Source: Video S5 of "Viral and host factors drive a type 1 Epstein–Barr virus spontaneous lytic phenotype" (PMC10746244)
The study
The authors characterise EBV strains carried by new B-cell lines made from tumours of Kenyan children and other patients with endemic Burkitt lymphoma, looking at viral latency and lytic replication. BL720 is one of these lines and carries the type 1 EBV strain 720. Gp350 is a viral glycoprotein displayed on the surface of cells in the lytic cycle.

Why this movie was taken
BL720 cells were stained with an antibody to gp350, without a lytic-inducing drug, and sorted by flow cytometry into gp350-positive and gp350-negative populations. This movie shows sorted gp350-positive cells; a separate movie shows gp350-negative cells. Cells settled into the wells of a 250-µm silicone microcell array in a glass-bottom dish, and each field was chosen to include a single whole well. The view is greyscale, apparently transmitted light; no fluorescent marker is shown, so gp350 status during filming cannot be read. Images were taken every 30 min for 96 h (193 frames). No clock or scale bar is printed.

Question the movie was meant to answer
What happens to cells sorted as gp350-positive over four days in culture; do they divide, die, or do neither?

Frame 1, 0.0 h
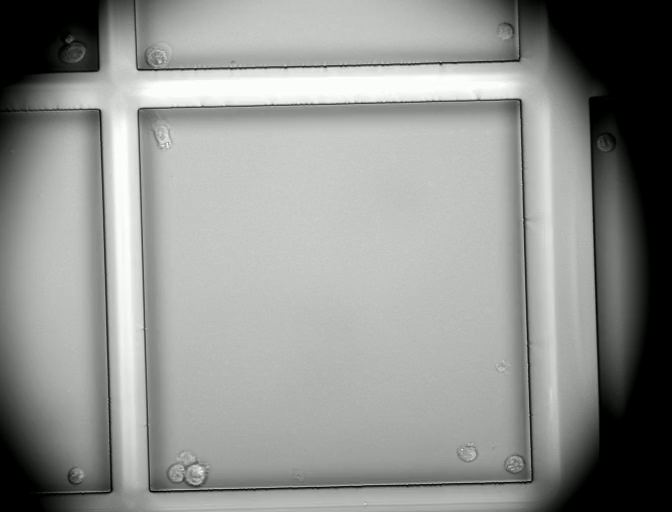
These are Burkitt lymphoma B cells, a tumour type driven by MYC and normally fast-dividing, carrying EBV genomes that in most cells stay latent with few viral genes expressed. In other EBV-positive lines, a minority of cells spontaneously switch on the viral activators Zta and Rta, replicate viral DNA and then make late proteins. One of these is gp350, the envelope protein that lets virions bind CD21 on B cells. Surface gp350 therefore suggests a late lytic stage, although bound virions could also mark a cell that is not making them. Lytic cells are usually expected to arrest their cycle and eventually die, and the movie tests whether that holds here.

At the start, the complete well holds about six cells: three touching in one lower corner, two near the opposite lower corner and one in an upper corner. Most are rounded, roughly 12–15 µm judged against the 250-µm well, with defined edges and granular interiors, so they appear largely intact. The upper-corner cell is elongated and ragged, either crawling with protrusions or already damaged; one frame cannot decide. A small fragment by the side wall is probably cell debris. No cell is clearly dividing, and granularity alone cannot prove lytic replication.

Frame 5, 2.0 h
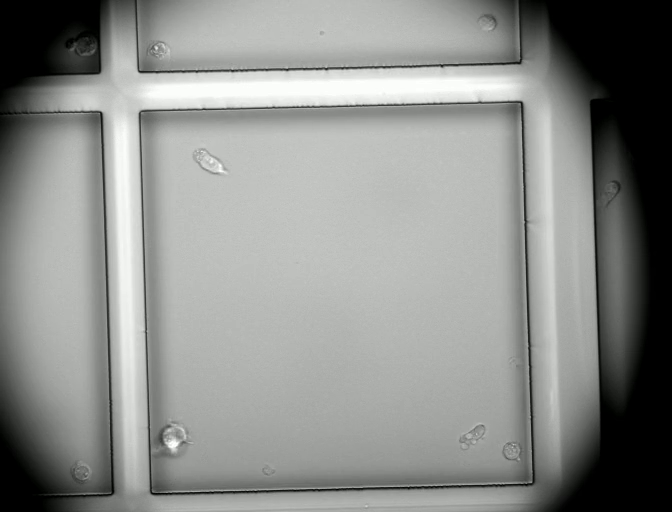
The surviving tumour cells are actively reshaping and at least one is migrating, so being sorted as gp350-positive has not left them inert. The upper-corner cell rounds up by 0.5 h, then moves roughly 30 µm into the well and becomes a tapered, polarised cell. This favours crawling over damage, settling the earlier doubt. Lymphocyte motility typically couples actin-driven protrusion at the front to myosin contraction at the rear, which would explain the changing shape. Passive drift may add to the displacement, but would not readily account for the repolarisation.

The three clustered cells draw into a compact, partly out-of-focus mass, probably by adhering and stacking, so the apparent drop in number is not evidence of death or fusion. Near the opposite corner, one cell changes from round to elongated with knobby lobes while its neighbour stays rounded. Those lobes could be blebs used in amoeboid movement or early apoptotic blebbing. No division is evident, but two hours is too short to infer arrest.

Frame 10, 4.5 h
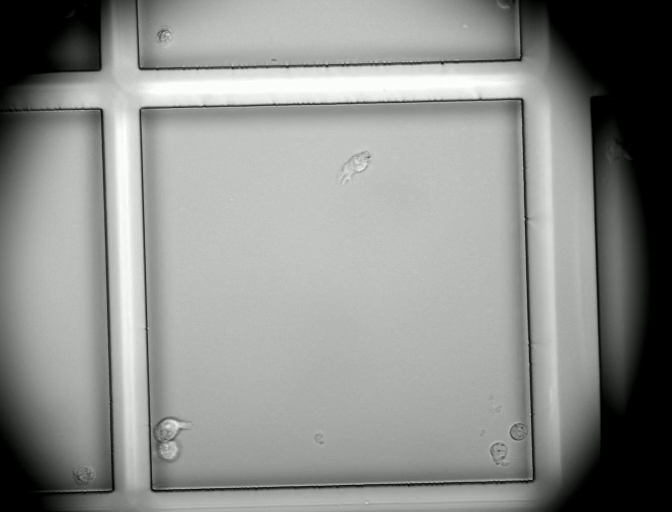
The sorted tumour cell that left its corner is now plainly an active migrator. It crosses the well to the far upper corner by 3.5 h, then turns and travels back to mid-well by 4.5 h, covering about 300 µm, with most steps near 2 µm/min. The forked, pointed end leads in both directions, so the cell has rebuilt its front after meeting the corner, probably by shifting actin protrusion and rear contraction. That reversal rules out drift as the main cause, although loose debris does shift.

The lobed cell near the opposite corner rounds by 3.0 h, then becomes lobed and vacuolated again. Such reversibility favours dynamic blebbing over committed apoptosis, but new fragments nearby could be shed from it. It and its round neighbour appear to swap places.

The corner cluster loosens enough to resolve two cells, one extending a long protrusion. Since three gathered there, this is not evidence of division; the third may be hidden. No division or clear death is visible.

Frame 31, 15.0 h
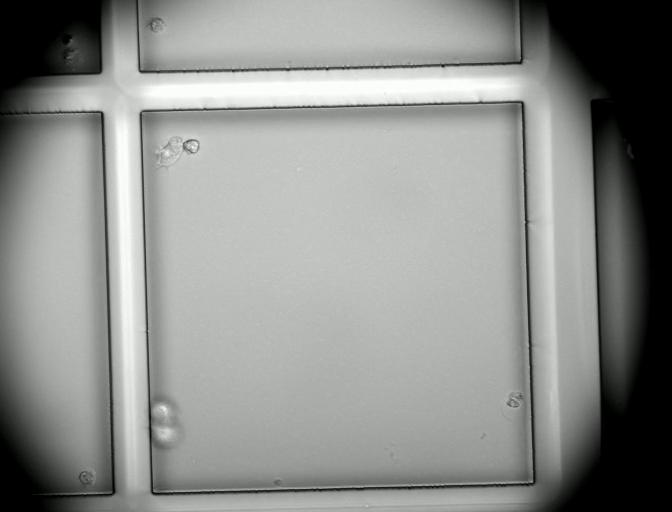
One gp350-sorted cell dies while a second becomes strongly motile. The rounder, largely immobile cell by the side wall boils with dark blebs at 5.0 h, rounds up again by 5.5 h, turns coarsely granular by 8.0 h and from about 9–10 h carries a clear, swollen blister that is still there at 15.0 h. That order suggests apoptosis followed by secondary membrane failure. Its lobed neighbour is the cell that crawls away, so its reversible lobes belonged to a motile cell.

That neighbour has left by 8.0 h and nears the upper corner by 10.5 h, where it rounds up. The original migrator loops down to the cluster by 10.0 h and then returns upward. Both are ragged and protrusive along the top wall at 13.0 h, consistent with continued actin remodelling. They meet by 13.5 h, and the second migrator rounds beside the first and shrinks to a compact, dark-rimmed body about 10 µm across by 15.0 h. Condensation could signal early apoptosis, but rounding reversed before, and contact alone shows neither engulfment nor virus transfer.

The clustered cells stay together, with two resolved and a faint small body sometimes visible near the wall. No proliferation is evident, and the cluster's third cell remains unaccounted for.

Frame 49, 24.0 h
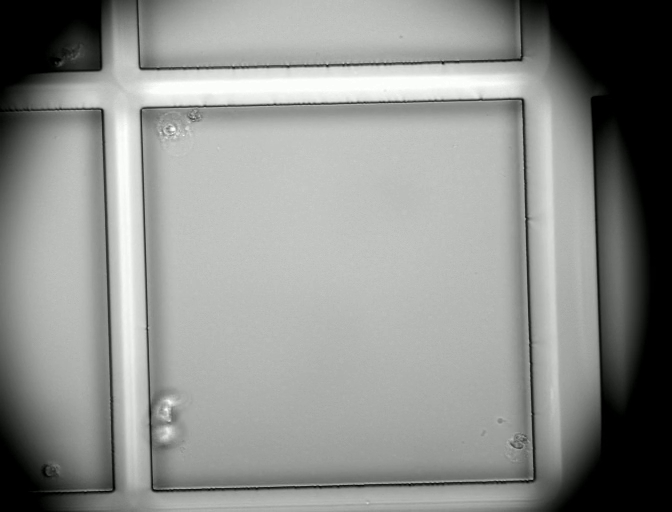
The larger upper-corner cell dies by swelling and losing membrane integrity. It stops crawling and rounds up by 16.5 h, is smooth and oval at 19.5 h, and is about 17 µm wide with a distinct central body by 21.0 h. It swells past 20 µm at 22.0 h, and by 22.5 h a pale, ballooned envelope surrounds a dense core, probably the collapsed nucleus; this persists at 24.0 h. Failed ion and water balance would produce this necrosis-like sequence. Unlike the side-wall cell, it shows no violent blebbing first. The rounding never led to cleavage, so it was not a completed division. Late lytic infection could be the cause, but sorting stress could too, and virion release cannot be seen.

Its compact neighbour never re-spreads and becomes coarsely granular and smaller, now favouring apoptosis-like death. The side-wall cell, already dead with a clear membrane blister before this interval, stays shrunken, and its shift toward the corner may be passive. The two clustered cells still change shape, so they are probably alive.

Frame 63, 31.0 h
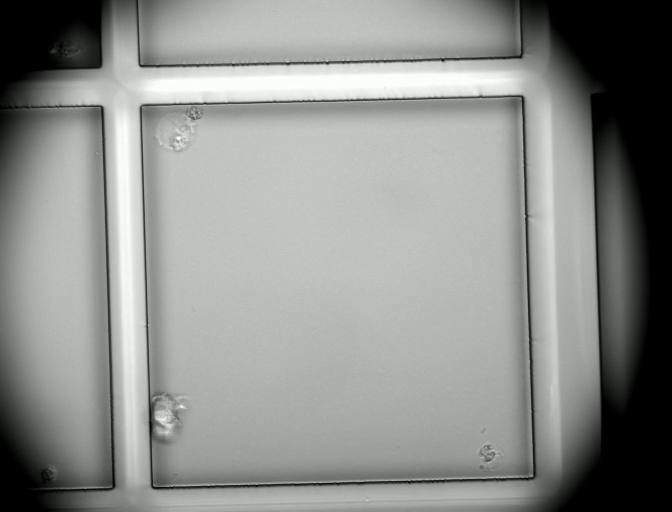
The gp350-sorted population is now split between three bodies that look dead and two cells that still look alive, with no sign of growth. In the upper corner, the ballooned cell never regains a cortex or crawls. Its pale envelope remains about 25 µm wide, and between 28.5 and 30.0 h its dense core lies off-centre and looks more granular. That fits loose nuclear and cytoplasmic remains slumping inside a failed membrane, strengthening the case for necrosis-like death. Its compact neighbour stays small, granular and fixed in place, as expected of a corpse.

The shrunken side-wall cell shifts toward the corner, then roughly 20 µm inward, without repolarising. Nearby debris also shifts, so passive drift is likely.

The clustered pair keeps remodelling, probably through continuing actomyosin activity: pressed together at 25.0 h, two rounded cells at 27.5 h, stretched along the wall at 30.0 h and ragged with protrusions at 31.0 h. The rounded pair is not evidence of division, since two cells were already there.

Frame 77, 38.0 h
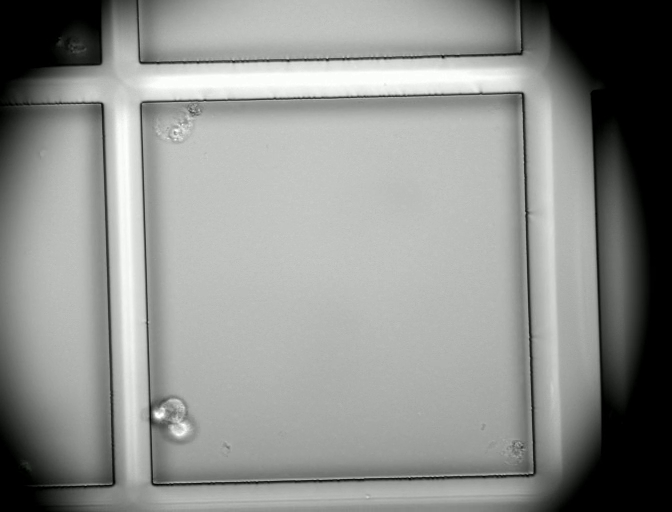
The clustered pair still has working cytoskeletons and repeatedly rounds up without dividing. At 32.0 h the two cells are nearly apart along the wall, one drawn to a point, and by 33.5 h they have drawn back into one mass, consistent with protrusion followed by contraction and adhesion. One cell is a smooth, sharply rimmed sphere at 35.5 h, is angular again at 36.0 h, and is rounded once more at 37.0–38.0 h, about 15–17 µm across, while its neighbour repositions around it. Mitotic rounding is possible, but no cleavage follows by 38.0 h, and the return to an angular outline argues for a contractile pause. The first upper-corner cell to balloon also rounded and swelled, so early loss of volume control is the other reading.

A small bright body, fixed against the wall from 35.0 h, could be the missing third cell or a fragment, so it does not show division.

The shrunken side-wall cell slides into the corner and becomes fainter and more granular, as a disintegrating corpse would. The two upper-corner corpses stay in place. In a neighbouring well, a ragged cell comes into view at 35.5 h and is gone by 38.0 h, suggesting that motility persists elsewhere.

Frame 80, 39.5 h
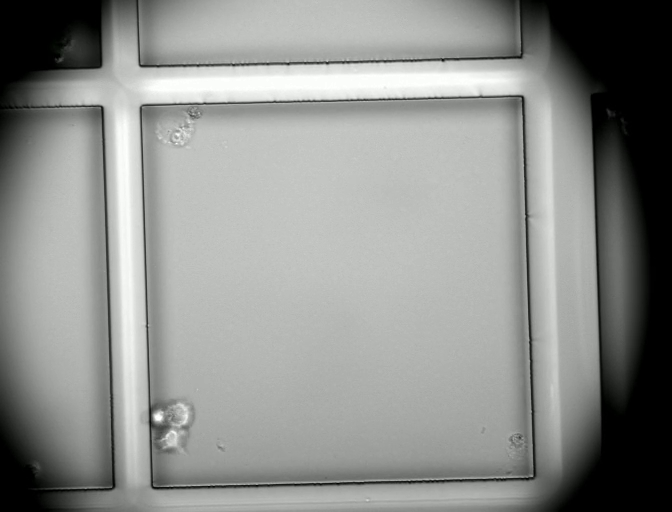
The large smooth cell in the cluster regains an active cortex, so its rounding was neither a completed division nor the start of lysis. It is already angular by 38.5 h, and by 39.5 h it has an irregular, ruffled edge. Early loss of volume control, as in the cell that ballooned and died, should not reverse like this. The earlier suspicion of that cell leaving its motile state therefore weakens, and rounding looks more like a contractile pause. Its neighbour slips toward the wall, rounds up by 39.0 h, then puts out several short, pointed protrusions by 39.5 h, probably through renewed actin assembly.

The small bright body stays against the wall while both cells change shape. That persistence makes a transient bleb or protrusion less likely and favours the missing third cell, roughly 8–10 µm across and perhaps dying, though a fragment remains possible.

The upper-corner corpses stay put, and the shrunken side-wall corpse only shifts slightly, without repolarising. No daughter cells appear.

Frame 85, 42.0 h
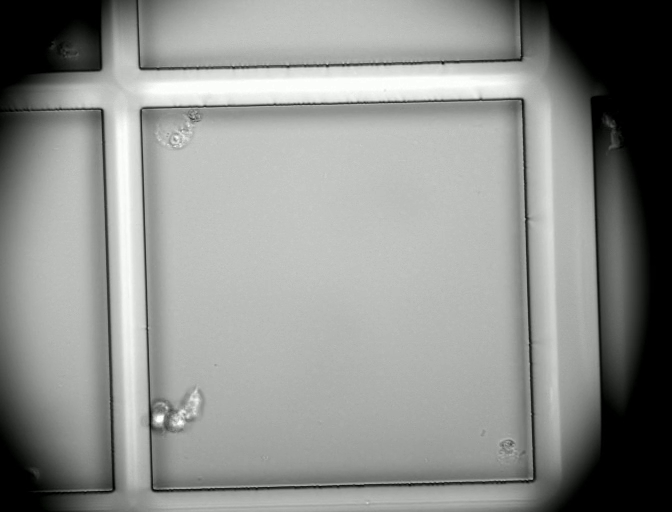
One of the two gp350-sorted cells in the cluster has probably divided between 40.5 and 41.5 h. From 35.0 to 40.5 h the cluster always shows two cells beside the small bright body fixed to the wall. The larger becomes a smooth sphere, roughly 16–17 µm across, at 40.0–40.5 h, with a faint line across its middle at 40.5 h that could be chromosomes aligned for mitosis. Its neighbour is also round at 40.5 h, at about 13 µm. By 41.0 h a third, out-of-focus body lies beside them, and by 41.5 h three ragged cells of similar size, each about 13 µm, are resolved besides the wall body. Halving the volume of the large sphere would give daughters of about that size.

No furrow is caught in the 30 min gaps, and both cells had rounded, so which one divided is not certain. The missing third cell is a weaker explanation, because the wall body is still in place and only two cells were visible for the previous hours. At 42.0 h one cell is polarised to a point, stretching about 25 µm away from the wall, probably through renewed actin assembly, so the new cells resume crawling quickly.

The upper-corner corpses are unchanged, and the side-wall corpse shifts only a few micrometres without repolarising, probably by drift.

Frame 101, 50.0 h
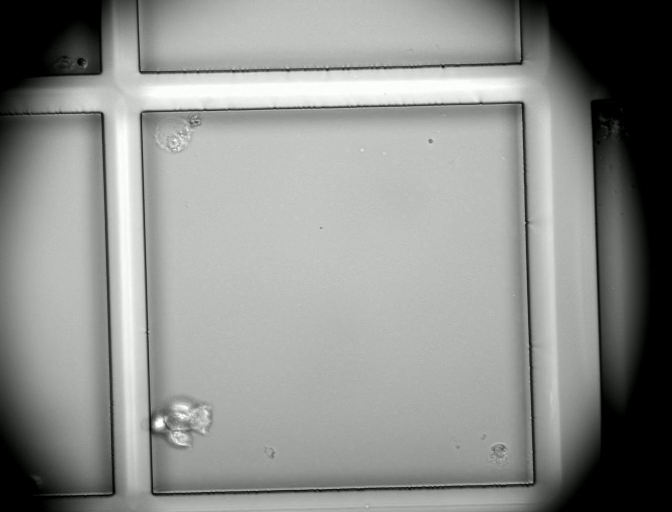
A further division among the gp350-sorted survivors is likely, because the cluster now holds at least four cells besides the bright body fixed to the wall. Three such cells were present at 41.5 h; at 46.0 h and again at 47.5–48.0 h four cell-sized bodies lie around the wall body. At 50.0 h four are resolved again, with one fanned out and ruffled on its outer side. The three corpses elsewhere are all accounted for, so none of them joined the cluster.

No furrow or separating pair of daughters is caught, and stacking blurs the boundaries. Large lobes could inflate the count, but repeated rearrangement without collapse favours living cells. If division is the source, a cell sorted as gp350-positive need not be terminally arrested. gp350 is a true late product that depends on viral DNA replication (PMC7699388), so ordinary abortive infection, which stops earlier, would not by itself explain the staining. Bound virions, imperfect sorting or survival after late gene expression remain possible.

The upper-corner corpses stay put, and the side-wall corpse still drifts. A small new fragment near the floor wall has an unclear origin.

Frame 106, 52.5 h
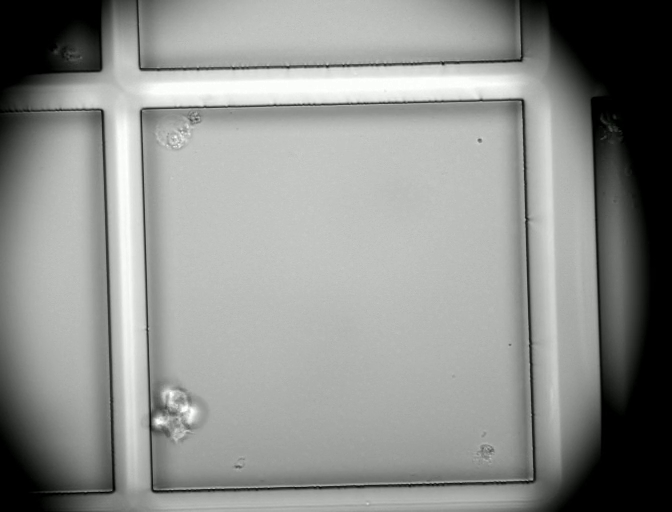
The gp350-sorted survivors are still actively remodelling as a group, and the count neither clearly rises nor falls. At 50.5 h four bodies lie around the small bright body fixed to the wall. The group loosens into rounded bodies at 51.0 h, and at 51.5 h one cell lies stretched out from the wall. At 52.0 h the cluster looks two-by-two, but one of those four is the wall body; the other three are two larger, ragged cells about 15 µm wide and one smaller, rounder cell. The fourth cell is probably stacked on a larger one, since cells overlap and drift out of focus throughout. By 52.5 h one cell carries short, pointed protrusions, probably actin-rich, while another lies out of focus.

Cells that repeatedly part and re-adhere are harder to explain as lobes of fewer cells, so an earlier division remains the better reading. No furrow or new division is visible.

The upper-corner corpses are unchanged. The side-wall corpse looks looser and more granular, and slides several micrometres in the same direction as the floor-wall fragment, so both are probably drifting.

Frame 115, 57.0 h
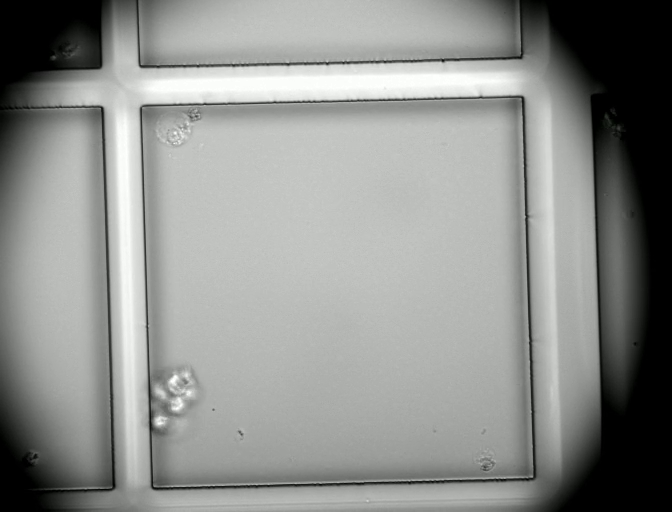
The gp350-sorted survivors remain motile as a group, crawling around one another and around a fixed point on the wall. At 53.0 h the larger cells are mostly rounded, and by 54.0 h they are ragged. By 54.5–55.0 h they spread into angular bodies, one reaching away from the wall, and at 55.5 h pointed processes radiate outward. By 56.0 h they have contracted back against the wall and shifted roughly 20 µm along it. Probably each cell renews actin protrusion while adhesion keeps the group together.

The small bright body barely moves as the others pass from one side of it to the other, suggesting a stuck, inactive cell or fragment. At 54.5–55.0 h at least five bodies are resolved besides it. This strengthens the case for earlier divisions, because the count no longer depends on that doubtful body, although overlap leaves it uncertain. No furrow is seen.

The upper-corner corpses are unchanged, and the side-wall corpse only drifts slightly.

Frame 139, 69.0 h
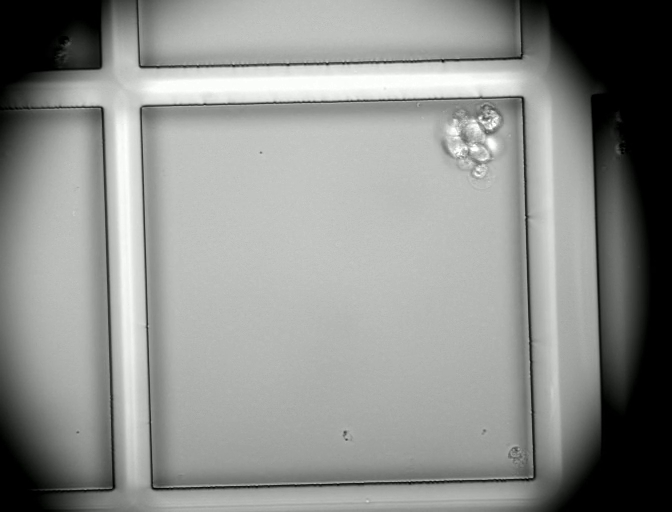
The gp350-sorted survivors leave their wall as one adherent clump already carrying a degenerating cell, then pick up other dead cells on the way. At 57.5–58.5 h, before the clump touches the two corner corpses, about seven bodies can be counted. One is coarsely granular, dark-rimmed and about 17 µm wide, with a clear, ballooned blister. It comes into view as the small bright body leaves the wall, so it is probably that body, perhaps the missing third founder, although a clump cell could have newly degenerated. About six intact-looking cells from at most three founders make division the best explanation without counting corpses, though no furrow is seen.

By 59.0 h the clump has climbed about 170 µm into the corner holding the corpses; by 61.5 h that corner is empty. A pale granular body and a core in a pale envelope trail from it at 60.5 h, as expected if sticky contacts tow the compact and ballooned corpses; engulfment is not shown. The clump then crosses the well, covering about 110 µm between 63.0 and 65.0 h. Debris shifts far less, so drift may help, but crawling probably dominates; a cell at the clump's edge bears short protrusions at 65.0 and 67.0 h.

The granular body stays recognisable in most frames. At 69.0 h a small core in a pale envelope still hangs from the clump, probably the towed ballooned corpse, though a new death is possible.

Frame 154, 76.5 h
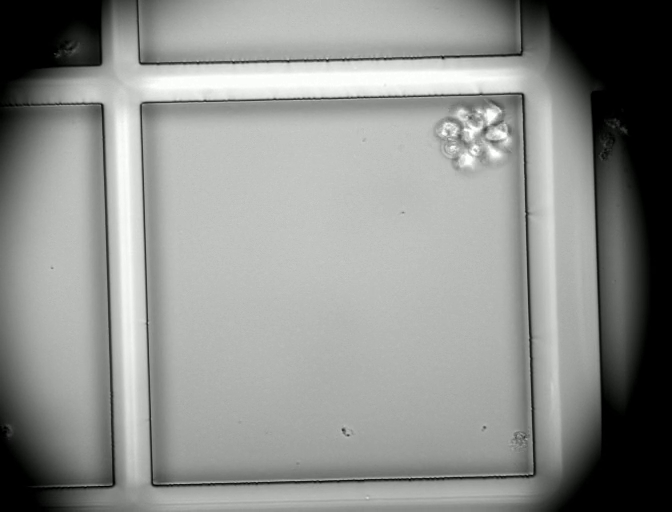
The lineage from the gp350-sorted survivors has probably kept dividing, because its clump now holds about ten bodies, up from perhaps eight at 69.0 h. Even if three are carried corpses, about seven remain against two or three founders, which would require more than one division. No furrow or matched daughters are seen, and looser packing or fragments could still raise the count.

The cells are exchanging places within a weakly adherent aggregate. By 73.0 h bright lobes radiate outward, and at 74.0 h the group opens along the wall after moving about 35 µm from its position at 70.0 h. By 75.0 h it has swung most of the way back, then tightens into a rosette. Crawling outer cells probably pull in different directions while contacts hold them together.

The coarsely granular body about 17 µm wide, present since the clump left its wall, is passed around as the cells rearrange, and at 74.0 h it looks beaded and ragged. Its long persistence makes it a carried, degenerating cell or corpse rather than a cell dying now. A core in a pale envelope persists at the edge, as expected of the ballooned corpse. The side-wall corpse grows fainter and looser.

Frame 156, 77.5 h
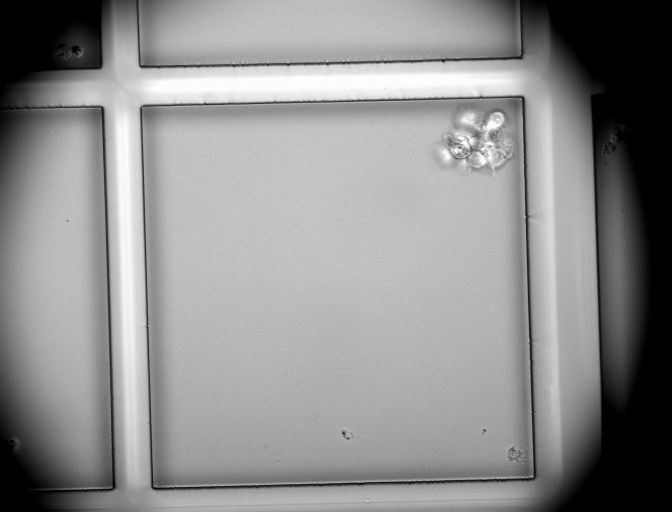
The clump descended from the gp350-sorted survivors keeps crawling and swapping neighbours, and its count holds up when it opens. At 77.0 h the rosette spreads into ten or eleven bodies, several with clear edges. One angular cell reaches about 25 µm from the clump's centre yet stays attached. This supports more than one earlier division, since several of these bodies are full-sized and less easily dismissed as fragments. No furrow is seen. By 77.5 h the cells pile up again, so the lower visible count probably reflects stacking rather than loss. One now has a round body tapering into the clump, and a thin process projects at the floor-facing edge, consistent with crawling cells held by adhesion.

A coarsely granular, dark-rimmed body about 17 µm wide stands out at 77.5 h. It is most likely the degenerating cell or corpse the clump has carried since 57.5 h, although neighbours cover it in some frames. A pale ring lies on the other side, possibly the ballooned corpse relocated. The side-wall corpse only drifts a few micrometres.

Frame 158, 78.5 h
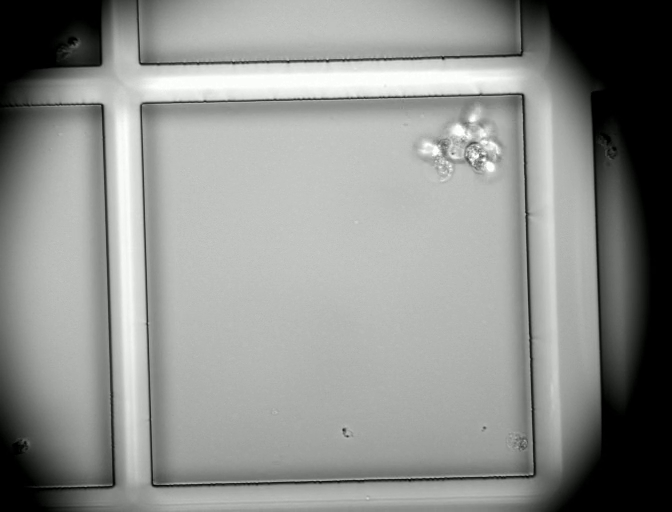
The gp350-sorted survivors' descendants are still crawling over one another, and their aggregate reorganises within 30 min without losing members. By 78.0 h the cells string out along the side wall into a column about 60 µm long, with rounded cells at its floor-facing end. By 78.5 h they have pulled back and fanned out into the well. About ten bodies are still resolvable, so there is no clear new division or loss; several are out of focus, probably stacked above their neighbours.

The coarsely granular, dark-rimmed body now lies on the opposite side of the clump but has moved only about 15 µm. Living cells may therefore be moving around a largely passive dying cell or corpse. A second granular body within a pale envelope hangs from the edge, possibly the ballooned corpse, though a newer death would look similar. The side-wall corpse spreads looser and drifts several micrometres.

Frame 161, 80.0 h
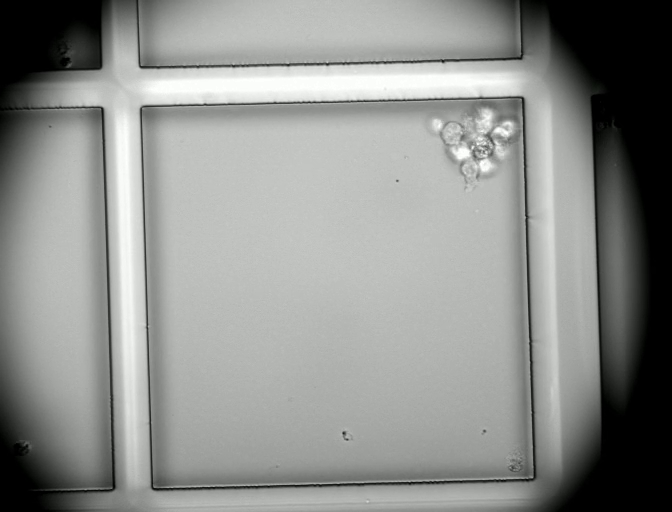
The living cells in the gp350-sorted lineage are still pulling, crawling and re-adhering, so the aggregate keeps remodelling at about 80 h. By 79.0 h it has moved roughly 20 µm into the corner. At 79.5 h it opens out, with one elongated cell extending a ragged, pointed end about 30 µm beyond the main group, and by 80.0 h it tightens into a rosette with a different ragged process facing the floor wall. Each process could be an actin-rich front or a trailing lymphocyte uropod; direction alone does not decide.

About nine or ten bodies remain resolvable, without a furrow or matched daughters, so no new division or loss is shown. The coarsely granular body, about 15 µm wide, shifts less than 20 µm while its neighbours rearrange around it, supporting a passive dying cell or corpse. The pale-envelope body is no longer distinct, probably buried or broken up.

The side-wall corpse slides roughly 15 µm toward the floor wall without repolarising while the floor-wall fragment stays put, so they are not always drifting together.

